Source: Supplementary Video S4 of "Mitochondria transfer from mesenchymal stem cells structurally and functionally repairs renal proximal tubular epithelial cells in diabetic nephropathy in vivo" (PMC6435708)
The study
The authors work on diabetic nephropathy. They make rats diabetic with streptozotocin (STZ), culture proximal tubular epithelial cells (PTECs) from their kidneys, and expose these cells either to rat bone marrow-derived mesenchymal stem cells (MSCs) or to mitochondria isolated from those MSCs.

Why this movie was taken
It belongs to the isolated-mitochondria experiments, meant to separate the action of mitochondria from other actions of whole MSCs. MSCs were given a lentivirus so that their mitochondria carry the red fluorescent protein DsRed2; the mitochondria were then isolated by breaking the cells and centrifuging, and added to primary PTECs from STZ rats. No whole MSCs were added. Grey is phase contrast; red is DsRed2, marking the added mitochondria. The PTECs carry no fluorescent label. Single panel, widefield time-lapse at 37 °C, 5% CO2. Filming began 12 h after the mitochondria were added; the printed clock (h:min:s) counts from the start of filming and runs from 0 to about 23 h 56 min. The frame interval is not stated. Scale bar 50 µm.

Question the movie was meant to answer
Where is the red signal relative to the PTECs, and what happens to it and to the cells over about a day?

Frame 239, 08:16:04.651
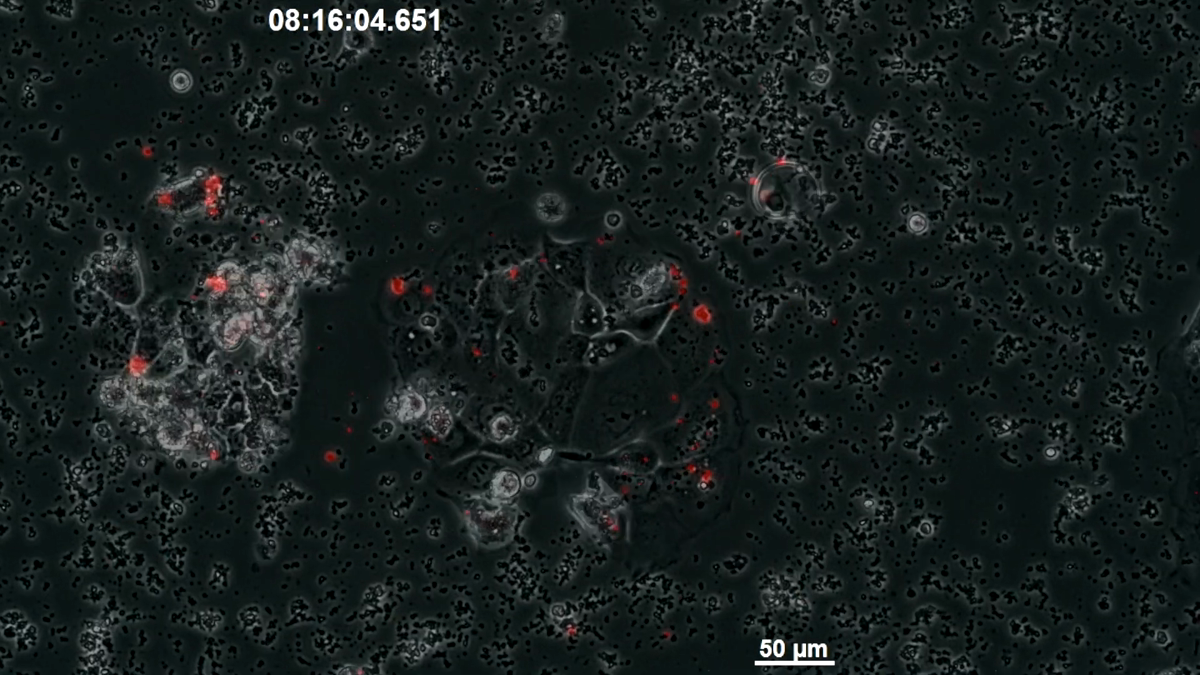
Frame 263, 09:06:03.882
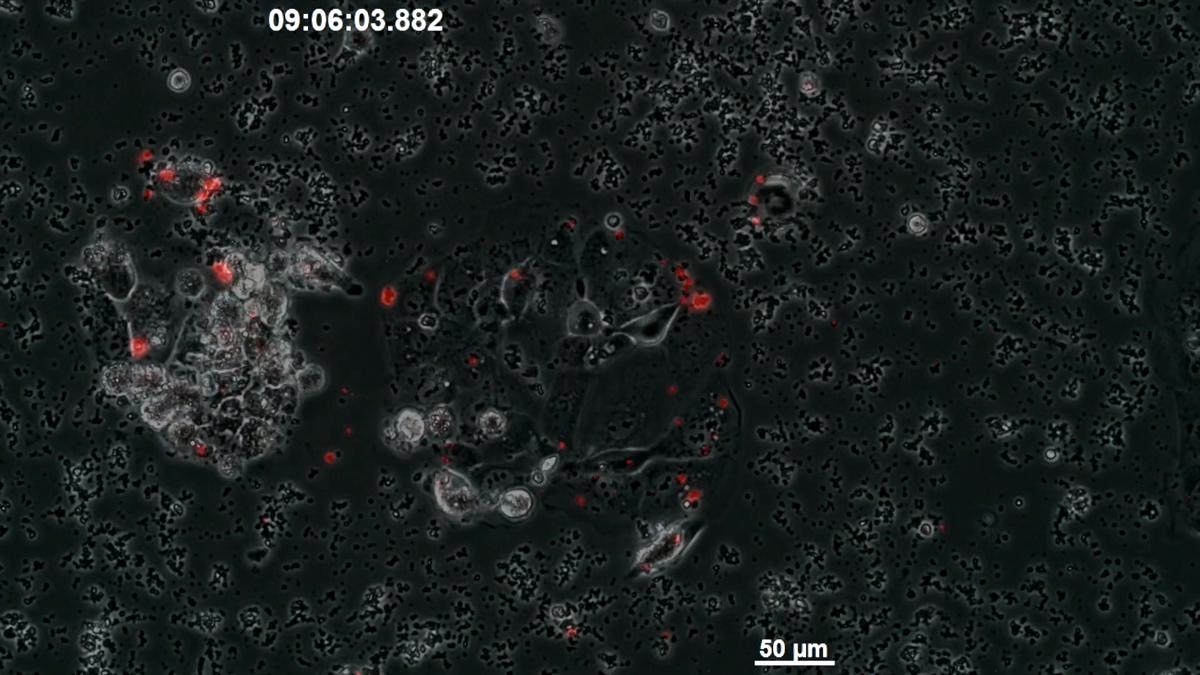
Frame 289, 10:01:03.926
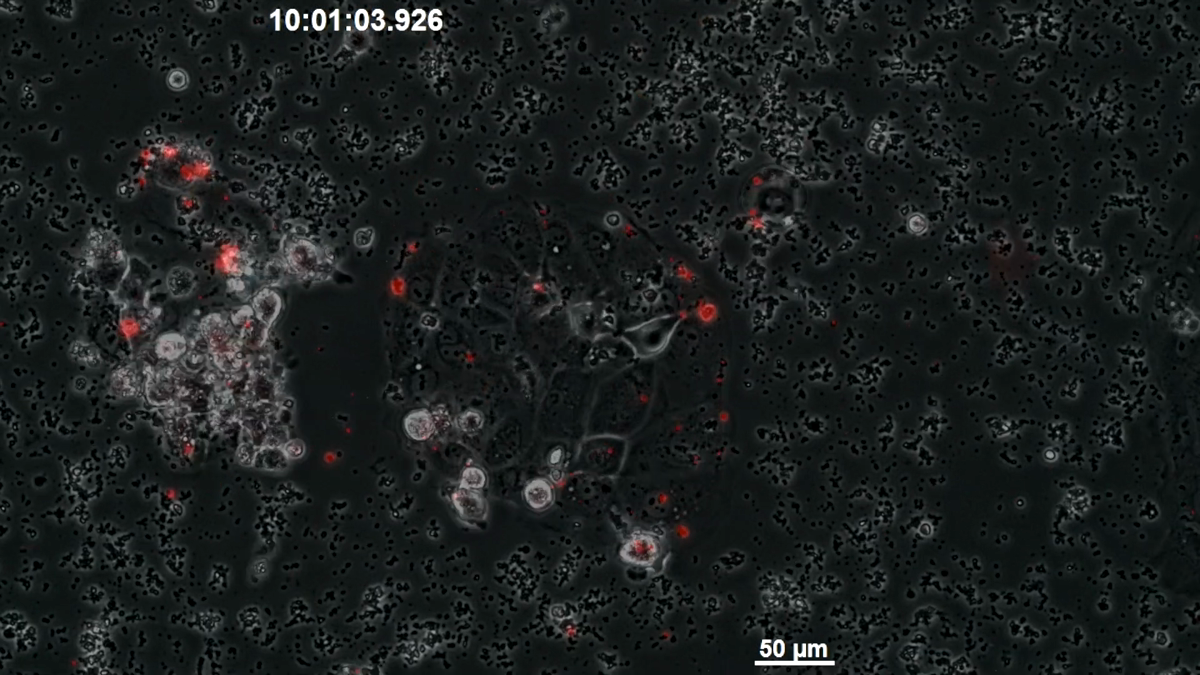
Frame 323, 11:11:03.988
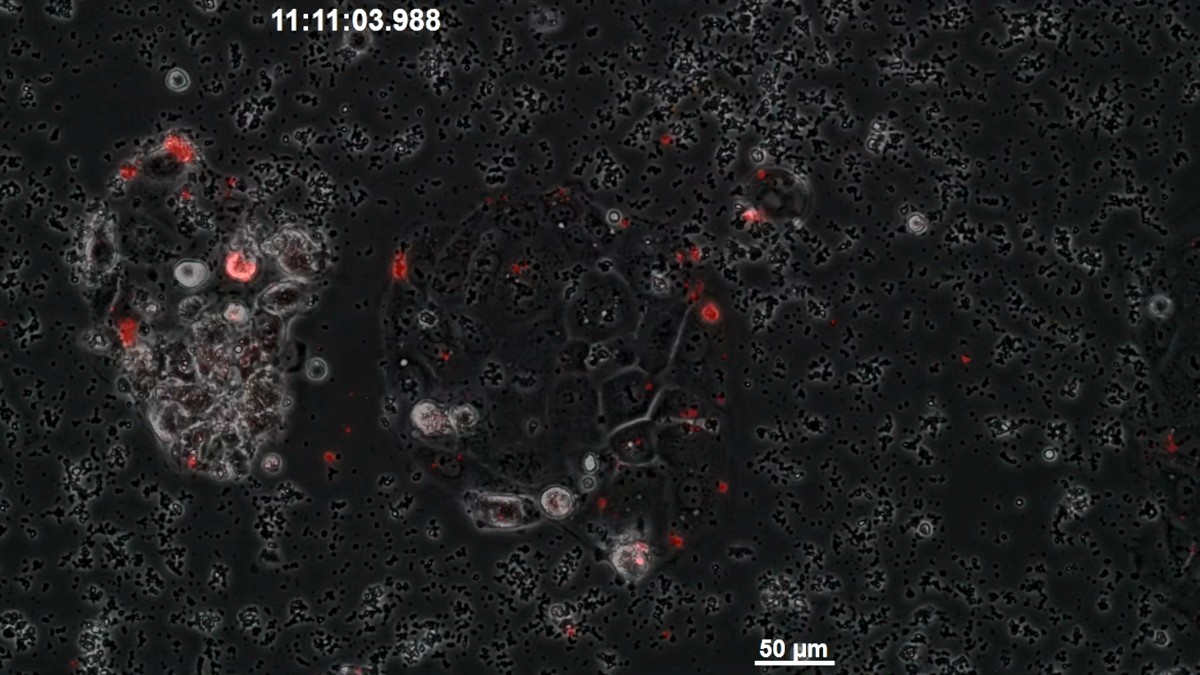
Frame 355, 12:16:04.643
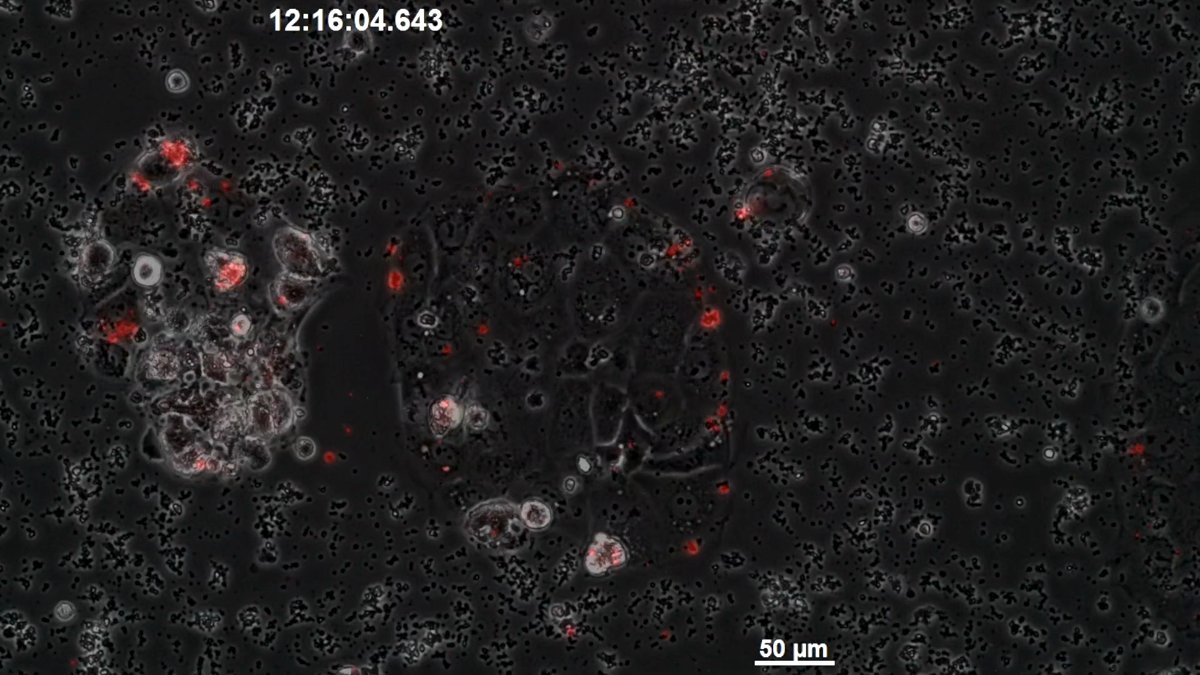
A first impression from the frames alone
A DsRed2 clump fixed on bare ground for hours becomes mobile and appears to break up when the island margin reaches it. Seen: a clump that settled by about 7:31 stays on the clean ground until about 16:21. When the thin island margin advances over this area, a cluster of smaller spots appears there (about 17:06-17:46) and shifts. Inference: contact with a cell changes the clump from substrate-bound to cell-handled. This could be pickup by surface ruffles, pinocytosis of fragments, or mechanical shredding. It is a cleaner before/after comparison than clumps that land directly on cells, because the clump's own hours on bare ground are the control.

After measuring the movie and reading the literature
Advancing cell picks up waiting clump; clump splits
In one movie, a red clump of added mitochondrial material lay still on bare dish for about 8.6 hours, started moving as a kidney cell's thin edge arrived, and some 85 minutes later divided once into two parts; what caused the division is untested.

Two tests could not be run on this widefield movie: whether the clump was in or on the cell, and whether the cell caused its division. What follows is one clump in one movie.

The first reader described a clump that sat on bare ground until a cell margin came, then became mobile and seemed to break up. The first half holds; the second needs correction.

The clump settles at about 7:15-7:30 and stays still within stage jitter for about 8.6 h. The thin edge of a spreading cell approaches at frames 453-463 and passes at 465-469. Movement begins at about 16:00-16:11, and step length rises about fivefold. One unlabelled dark speck nearby also waits and moves as the edge comes, so pickup is not special to red material. By eye, 5 of 5 static red specks reached by a cell in S4 left their place, though C lingered beside the margin first. In S3 the one speck overrun by cells neither moved nor split. That makes 5 of 6, and contact is not sufficient.

The clump does not break on contact. It travels intact for over an hour, turns irregular at about 17:06, lobed at about 17:20 and two bodies at about 17:33. The parts hold about 83-103% of the signal just before, the piece 15-21%, but the intact object itself read about 10% low at 495-497. A newcomer is unlikely, not excluded. The other spots of the reported cluster are not fragments: one had lain on the ground for hours, another came with the cell. Spot A was picked up too and stayed single, so division followed pickup in 1 of 2 particles followed. Spontaneous loosening remains open, since only one untouched speck was comparably bright.

Later, at about 18:20-18:50, the piece and spot A meet a neighbouring cell, and two spots of matching intensity then move with it while the main body stays. This may be a handover, or overlap.

The source text reports uptake and cytoplasmic persistence, and Fig. 2b follows one particle onto a cell; neither describes waiting, splitting or redistribution. Figs 1, 3-6 and supplementary figure images stayed unopened at the call limit. Engulfment of isolated mitochondria is known (PMC4190914) and margins clear particles from a substrate (PMC5691206). I score this a new case of a known kind. Confocal stacks with membrane dye and quenching of outside signal, on many clumps with untouched size-matched controls, would decide it.

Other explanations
1) Newly landed material mimics break-up (0.15): combined signal does not rise at 493-507 and the lobed shape precedes separation; but signal noise of about 10% would hide a faint newcomer.
2) Neighbouring spots gathered by the cell: true for the other spots of the reported cluster, not for the shed piece.
3) Spontaneous loosening with time (0.35): cannot be excluded. Untouched specks did not visibly split over hours, but nearly all are smaller; only N (about 5,900) was of comparable brightness, and it sat in debris. So the control for size is n = 1.
4) Drift, refocus or gain: drift about 2 px; red background rises at about 465-640, local background was subtracted. Refocus could affect spot shape and intensity by some per cent; it does not explain two bodies moving apart.
5) Digestion, mitochondrial fission, pinocytosis, mechanical shredding: none tested. The fade of the main body fits digestion, bleaching, defocus or more shedding equally.
6) Overlap rather than handover to the neighbour (0.5): matching intensities and shared motion favour transfer, but projection cannot settle it; a bright refractile body in that cell also disturbs the red measure, and the two spots merge at 563-571 with changed intensity.

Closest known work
NEAREST, opened in passages: PMC4190914, time-lapse of DsRed2 isolated mitochondria; cells engulf mitochondria attached to their surfaces within 1-2 h and gather them near the nucleus. Same: material and active pickup. Differs: the passages show no hours-long bare-ground wait and no splitting.
PMC5691206 (passages): edge cells of spreading monolayers take up microparticles and clear the substrate; particles above about 5 um not internalised at their spreading speed. Same: a margin clearing settled particles. Differs: inert beads, sarcoma cells, no break-up.
PMC5634993 (passages): isolated mitochondria enter by ruffles and macropinosomes, in 0.5-1.5 um vesicles; much smaller objects.
PMC4868981 (passages): TEM of cell extensions engulfing isolated mitochondria.
PMC7461560 (passages): fibroblasts move to and engulf melanosome clusters.
Abstract only: PMC3791455, macrophages lift surface-bound bacteria; PMC10276914, astrocytes pass engulfed tau material on.
LEFT AS NEW: one timed ground-to-cell pickup of a mitochondrial clump with its own long baseline, one later division, and one possible handover. All n = 1.

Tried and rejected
Rejected: break-up at the moment of contact (over 1 h intact first); all small spots as clump fragments; drift as the motion; pickup specific to mitochondria (1 unlabelled speck also moved); 'any contact mobilises' (S3 speck, 0 of 1); a general rule of break-up after pickup (1 of 2 followed). Speck E was not counted: its edge contact and disappearance (after about 619) were not resolved. Not run for lack of calls: following C, L and N after pickup, split rates of all clumps on and off cells, S1/S2, and the unopened figures. Searches on break-up of engulfed aggregates and handover gave no direct match for isolated mitochondria; this is a limited search of titles and abstracts.

